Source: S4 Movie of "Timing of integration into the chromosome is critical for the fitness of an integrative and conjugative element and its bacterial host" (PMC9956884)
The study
The authors work on ICEBs1, a mobile genetic element that sits in the chromosome of the bacterium Bacillus subtilis and can be switched on, cut itself out, replicate and transfer to other cells. They study when it integrates in a new host and how that timing affects element and host.

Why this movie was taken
To follow the DNA of single cells after the element is switched on while it cannot leave the chromosome. Strain SAM427 carries ICEBs1 lacking xis, the gene needed for excision. Xylose induced rapI, which activates the element, for 60 min at 37°C in minimal medium; cells were then washed and placed on nutrient-rich agarose pads with DAPI. There is one greyscale panel, presumably the DAPI (DNA) channel. The caption gives imaging every 15 min for 45 min, then every 3 min for 2.25 h, but this file has only 13 frames, so the spacing between frames is uncertain. No clock or scale bar is visible in the frames seen.

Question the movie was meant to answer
What do the shape, position and distribution of the DNA look like over time in these cells?

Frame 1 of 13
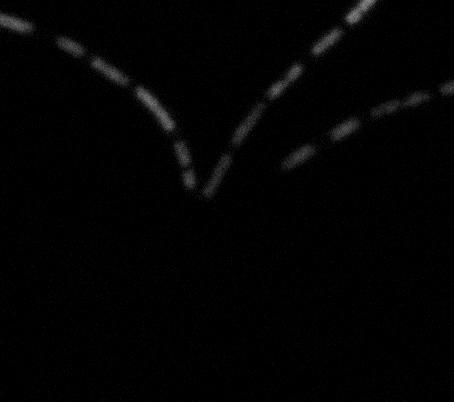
These are chains of *Bacillus subtilis*, rod-shaped cells that stay joined end to end after division, with the presumed DAPI signal marking each compacted chromosome, or nucleoid. Normally a cell copies its chromosome from one origin, SMC condensin and the Par system move the sister copies apart, and a septum forms between them. ICEBs1 sits in that chromosome, held silent by its repressor ImmR. From other work, RapI relieves this repression through the protease ImmA; Int and Xis then cut the element out, while the relaxase NicK nicks its transfer origin and starts rolling-circle replication. Without xis the element stays put, so NicK can start replication inside the chromosome itself. The movie probes what that does to the nucleoid.

After the hour of induction, the DNA still looks largely orderly: most nucleoids are smooth rods filling much of their presumed cell length and separated by dark gaps. Several are pinched into two lobes or lie as close pairs, which fits sister chromosomes separating. Some nucleoids are fainter, perhaps from uneven dye uptake or focus. Element activation is inferred from the treatment, not seen here, and without a membrane marker I cannot place the septa. Any damage has not yet visibly disrupted chromosome organisation.

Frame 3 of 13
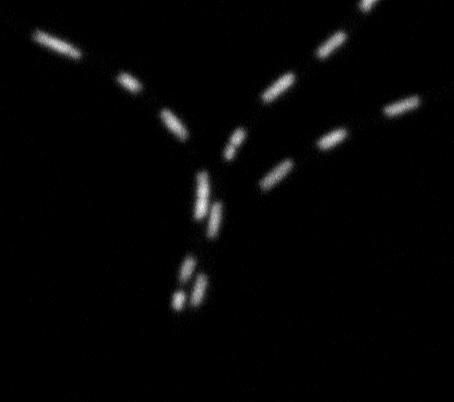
The cells keep growing, but their chromosomes have stopped keeping pace. The chains lengthen, and the two longer ones now fold into parallel runs at their ends. Yet the same nucleoids can be followed in order, about 30–40% farther apart in places, with no clear new ones between them. Most have also shortened, leaving wide stretches with little DNA signal. One two-lobed nucleoid shrinks without splitting, and a neighbouring pair in the third chain draws together into one rod. Separation of those sisters has stalled or reversed, so my earlier reading of paired lobes as orderly segregation was too hopeful for them. The end pair of the first chain does move slightly apart.

Blocked or damaged replication from NicK acting at the trapped element would probably explain growth without new nucleoids. The richer medium, DAPI or light exposure could also compact DNA, and no control strain is shown here. Brighter signal fits compaction but also continued dye uptake, so it does not prove more DNA.

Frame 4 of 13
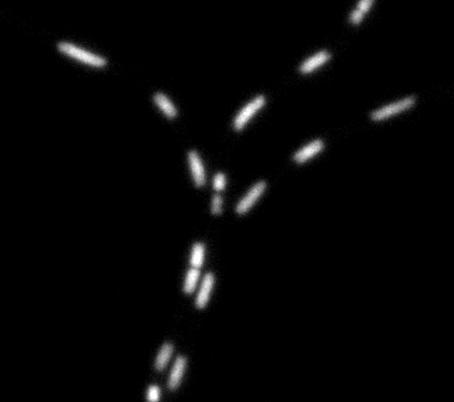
The cells keep elongating without adding chromosomes. Neighbouring nucleoids move roughly 10–30% farther apart, yet each can be matched to its predecessor and most keep about the same length. The outer one in the third chain lengthens, so the DNA is not uniformly shrinking.

Two joined nucleoids now divide into distinct masses. The long rod in the first chain gains a sharp cleft, and the two-lobed one in the second separates, so my earlier impression that the latter had stalled was premature. Even so, the halves stay nearly touching while DNA-poor cell length opens on either side. They probably finished separating, or a septum closed between them, without the usual movement toward new cell centres; no membrane marker shows which. The second-chain halves are unequally bright, which could mean uneven DNA sharing, though focus or dye access could also explain it.

Failed replication from the trapped element remains a plausible cause. Generally brighter DAPI does not establish DNA synthesis.

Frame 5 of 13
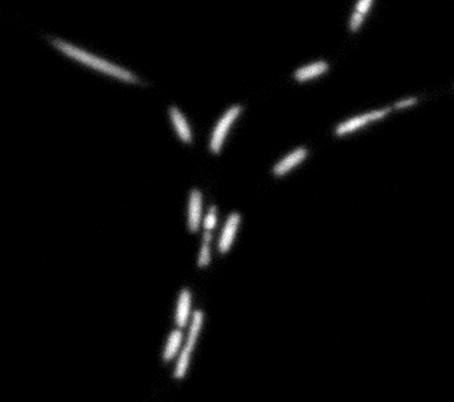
The cells keep elongating, and some chromosomes now stretch out instead of resolving into two compact daughters. The outermost nucleoid of the first chain nearly doubles in length and becomes fainter, with tapering ends, while its total DAPI signal rises only about 20%, so much the same DNA is spread along more of the cell. No gap opens in it, so a septum has probably not closed across it. The second-chain nucleoid beside the cleft pair also roughly doubles in length, with only a shallow dip along it. In the third chain, the outer nucleoid keeps a dense body but sends a thin extension toward the chain's end, with a nearly detached patch beyond. The unequal pair in the second chain becomes a bright clump with faint, narrow DNA on either side, strengthening the case for uneven DNA distribution.

Decondensation or damaged, incompletely separated chromosomes could produce this, perhaps after NicK-driven replication from the trapped element; DAPI or light damage remains possible. The response is patchy: many neighbours remain smooth rods, at most about a third longer. The cleft pair in the first chain also lengthens and its centres move apart, so separation there was slow rather than blocked.

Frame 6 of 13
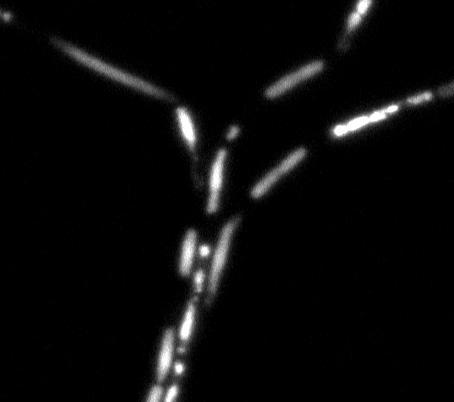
The cells keep elongating, and their DNA now takes two contrasting forms. In several, the nucleoid breaks into unequal masses. The second chain's bright clump ends as a compact round spot amid other patches and beads, though crowding prevents exact matching there. Farther out, another nucleoid gains a dense centre, paler ends and a separate patch. The third chain's outer nucleoid becomes very bright and beaded, its total DAPI signal about doubling. A neighbour in the first chain brightens and trails a faint thread into formerly DNA-poor cell length.

Others spread smoothly: two in the third chain and one in the second roughly double in length and dim. Their total signal rises only about 30–45%, so they have mainly spread out rather than doubled their DNA. Few now keep their earlier form, so the modest lengthening I noted before was probably an early stage.

Chromosome breakage, failed sister separation or septa closing on DNA could make the fragments, plausibly downstream of NicK-driven replication at the trapped element. The brightest cells may also have leaky envelopes that admit more DAPI, and phototoxicity remains possible.

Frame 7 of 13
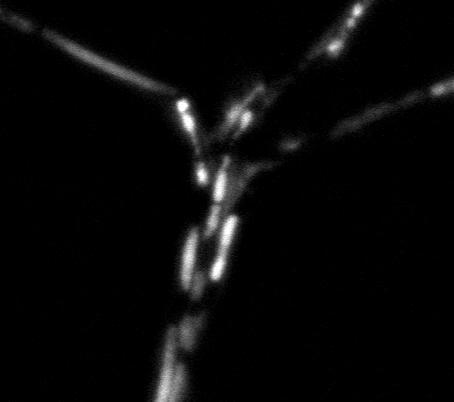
Some cells have probably lost their integrity, because DNA signal no longer stays within rod-shaped outlines. Where the third chain had a smooth nucleoid, there is now a faint, flared haze wider than a cell and a small separate patch. A faint, cell-wide smear replaces its very bright, beaded neighbour, and irregular clumps lie where the second chain had an orderly rod. Lysis would explain this spill and would support my leaky-envelope guess. However, the chains may also have buckled, slid outward or left focus, and the long step prevents certain matching.

The first chain is easier to follow. The nucleoid with a trailing thread breaks into a round spot and a short rod, while a bright clump collects at the thread's far end, so DNA has moved or spread unevenly along that cell. The long nucleoid beside it stays smooth.

In the third chain, a pale, tapered nucleoid has apparently become brighter and two-lobed. Its faint end tapers are gone but its main body is no shorter, so the DNA has gathered into two connected lobes along the same stretch of cell. Chromosome damage from the trapped element could underlie this mixed response, but phototoxicity remains possible.

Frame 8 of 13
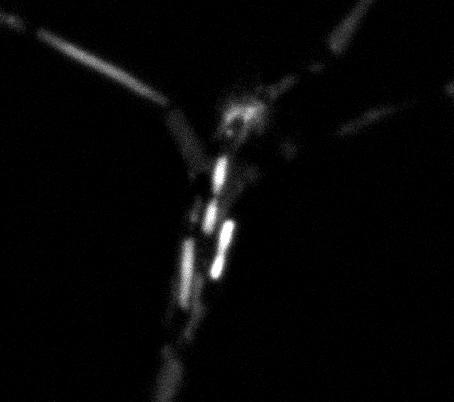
More cells have probably lysed, this time in the first chain, where the outcome is easier to follow. Its round spot, rod and thread give way to a faint haze nearly twice the width of the intact rods, and only a weak patch remains near where the far clump lay. In this cell, brightening and fragmentation came before the collapse. At the far end of the paired runs, the long bright DNA also drops to a broad, dim haze. Neighbours stay sharp, so a general loss of focus is unlikely. The second chain's clumps likewise merge into a diffuse, ring-like cloud, strengthening the case for lysis there.

Other cells still hold their DNA. The long first-chain nucleoid remains smooth. Among the central cells, one nucleoid loses its thin extension and the next becomes brighter. The two-lobed one has a narrower waist, but plenty of DNA still bridges its halves, so sister separation has not clearly advanced.

Damage from NicK-driven replication could trigger lysis; other work calls such replication lethal when ICEBs1 cannot excise (PMC11841131). Prophages need not do the killing: in the authors' companion recording of a strain made to exclude SPβ, PBSX and skin, cells still spread their DNA and lyse. Phototoxicity remains possible.

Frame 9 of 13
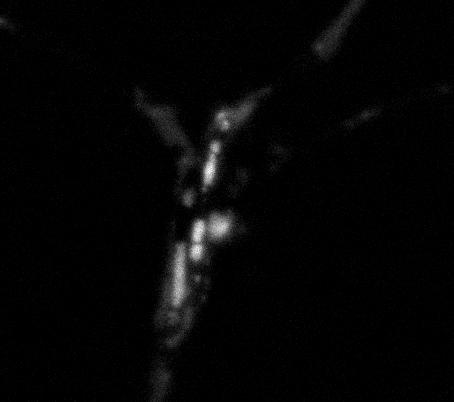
Cells are now losing their DNA quickly, including one whose DNA had shown no brightening or fragmentation. The long, smooth nucleoid of the first chain vanishes within one step, leaving only faint, cell-wide haze near its inner end. Lysis probably released its DNA, so fragmentation and strong brightening are not required before collapse. In the authors' companion phase-contrast recording of this strain, cells likewise go from intact to ghost within one 3 min interval.

The central cells break down too. The uppermost nucleoid pinches off a round spot, and the next apparently splits into two unequal masses. The two-lobed nucleoid beside them is most likely now a round, diffuse cloud wider than a cell, which suggests its envelope failed before its two halves had parted.

One smooth rod of the first chain persists, somewhat dimmer, amid haze. Bleaching may add to the general dimming, but not to the rounding and breakup. Chromosome damage from the trapped element remains the leading explanation. The companion strain also lyses with no DAPI mentioned, while cells whose ICEBs1 can excise keep growing under the same imaging, so light or dye could contribute but is not needed.

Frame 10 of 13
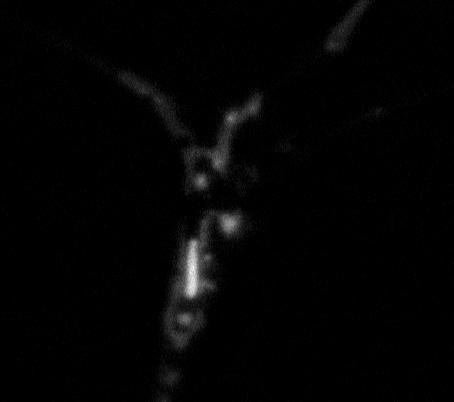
Two more central cells have probably lysed, and the compact, bright DNA is now mostly gone. The nucleoid that had pinched off a round spot is replaced by a dim smear continuous with the neighbouring haze. The one split into two masses leaves only a faint curved strand reaching toward the round cloud, which has itself shrunk and dimmed. As with the first-chain cell that broke into a spot and a rod, breakup into unequal pieces came one step before collapse, which fits fragmentation as a late sign of a failing cell.

The surviving smooth rod, in the first chain, regains the brightness it had before its last dip and becomes slightly shorter. Its dimming was therefore not steady bleaching or DNA loss; a small focus change would explain both steps. It shows neither the lengthening of a growing nucleoid nor a division.

The older hazes narrow into strands and rings, probably released DNA draping around cell remnants. Damage from the trapped element remains the likeliest cause.

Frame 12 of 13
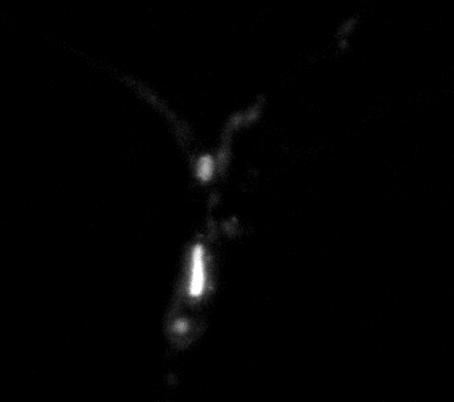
One intact-looking nucleoid and a few compact remnants stand out ever more strongly as the DNA of the lysed cells fades. The round cloud among the central cells shrinks to a weak patch, its curved strand breaks into faint pieces, and the smears along the outer chains dim. Released DNA may be dispersing or being cut by nucleases, but the empty background darkens over the same steps, so part of the fading along the chains is probably a change in image settings rather than lost DNA.

The surviving rod brightens over two successive steps, against that general darkening, until it saturates, and becomes about a tenth shorter and thicker toward one end. This favours DNA compaction, DAPI entering through a leaking envelope, or both. It shows no sign of dividing or growing.

Where the chains meet, a small spot becomes a brighter, oval mass as the surrounding ring disappears. DNA may be collapsing there inside a cell remnant, or a tilted remnant may be coming into view; regrowth seems unlikely.

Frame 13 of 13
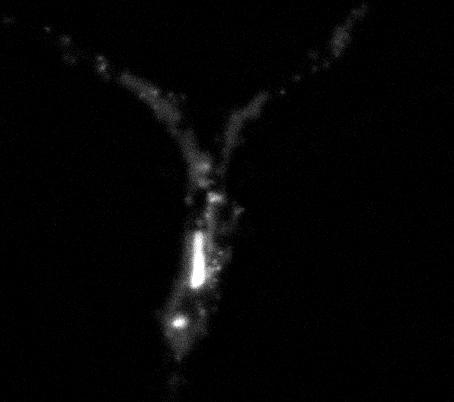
The lysed cells leave their DNA as scattered debris along the old chains, while one chromosome still holds together. Tracts and beads too faint to see a step ago are visible again along the first and second chains and beside the rod. Dead cells would not remake DNA, and the empty background brightens again too, so a change in focus or image settings has uncovered DNA that never left. The third chain's DNA does not reappear, so it has probably dispersed.

The oval mass where the chains meet goes the other way, leaving two weak patches in haze. Since nearby debris brightens, that remnant probably came apart or released its DNA, though it may have moved out of focus. The small spot beyond the rod becomes sharper and brighter, perhaps through condensation or refocusing.

The surviving rod remains undivided; its slight apparent lengthening may reflect saturation and debris beside it. Overall, these cells grew, failed to distribute DNA evenly, and mostly collapsed. That fits lethal replication from the trapped element. This movie has no control of its own, but in the authors' companion recordings cells with excisable ICEBs1 keep growing, and the trapped element is followed by lysis without DAPI mentioned and without SPβ, PBSX or skin.

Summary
*B. subtilis* cells normally replicate one chromosome, separate the sister copies and divide between them. From other work, RapI relieves ICEBs1 repression, and NicK then nicks the element's transfer origin to start rolling-circle replication. Without Xis, this probably happens inside the chromosome, which other work calls lethal (PMC11841131). Thirteen frames over the caption's 3 h suggest about 15 min per frame. Nucleoid spacing supports this, growing by about 20% at the steps before and after frame 4, far too much for 3 min. Times remain estimates.

At 0 min, most nucleoids were orderly rods. By 30–45 min (frames 3–4), cells lengthened while nucleoids moved apart without clear new ones appearing. At 60–75 min (frames 5–6), some nucleoids stretched smoothly to about twice their length and dimmed, while others became unequal clumps, beads and threads. From about 90 to 135 min (frames 7–10), DNA in cell after cell became haze wider than a rod, probably through lysis. By 180 min, scattered debris surrounded one intact-looking, bright nucleoid. Element-driven chromosome damage fits this sequence, but activation itself was not visible.

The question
DNA began as regularly spaced, rod-shaped nucleoids (frame 1). As cells grew, it became sparse along the chains, with wide DNA-poor stretches (frames 3–5). It then became uneven: some nucleoids stretched, while others formed clumps, threads and detached patches (frames 5–7). Finally, most lost their rod outlines and became haze, strands or debris, with one rod persisting (frames 7–13).

The movie answers the descriptive question clearly for early and middle frames, but only partly later, when crowding, focus and a shifting background limit tracking. Fading of debris in frames 10–12 is partly an imaging change. Alone, it cannot show that the trapped element caused these changes. The companion movies help: cells with excisable ICEBs1 grow for 3 h without lysis, while the same trapped-element strain, filmed with no DAPI mentioned, lyses from about 75 to 145 min. DAPI and its illumination therefore seem unnecessary for lysis. No companion movie shows DNA in an excisable control, so the nucleoid shapes themselves lack one.

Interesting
1. Probable lysis was staggered within chains, and one long, smooth nucleoid vanished in a single step (frames 8–9). In the companion movie cells collapse within one 3 min interval, so an abrupt failure is likely. PBSX or SPβ induction is not required, because a strain made to exclude SPβ, PBSX and skin also spreads its DNA and lyses. Confidence is high for abrupt lysis, low for what breaks the envelope. Test with a membrane dye and propidium iodide at short intervals, alongside *nicK*- or *oriT*-deleted controls.

2. Nucleoids took two forms: smoothly stretched and dim, or clumped and bright (frames 5–7). Stretched ones doubled in length with only 30–45% more total signal, so they mainly spread. These forms could reflect different damage levels or successive stages. Confidence is high for the difference, low for its cause. Test with a tagged nucleoid protein, RecA-GFP, and fluorescent tags at the origin and beside ICEBs1.

3. One first-chain nucleoid stayed rod-shaped, brightened beyond its earlier level after frame 10, and neither lengthened nor divided. In the authors' reporter movie, survivors without reporter signal grow and divide, while some reporter-positive cells persist but elongate little. This rod looks more like the latter, so it is probably an arrested cell rather than an escapee. Confidence is moderate that it persisted, low on its fate. Test with an activation reporter, propidium iodide and longer imaging for regrowth.

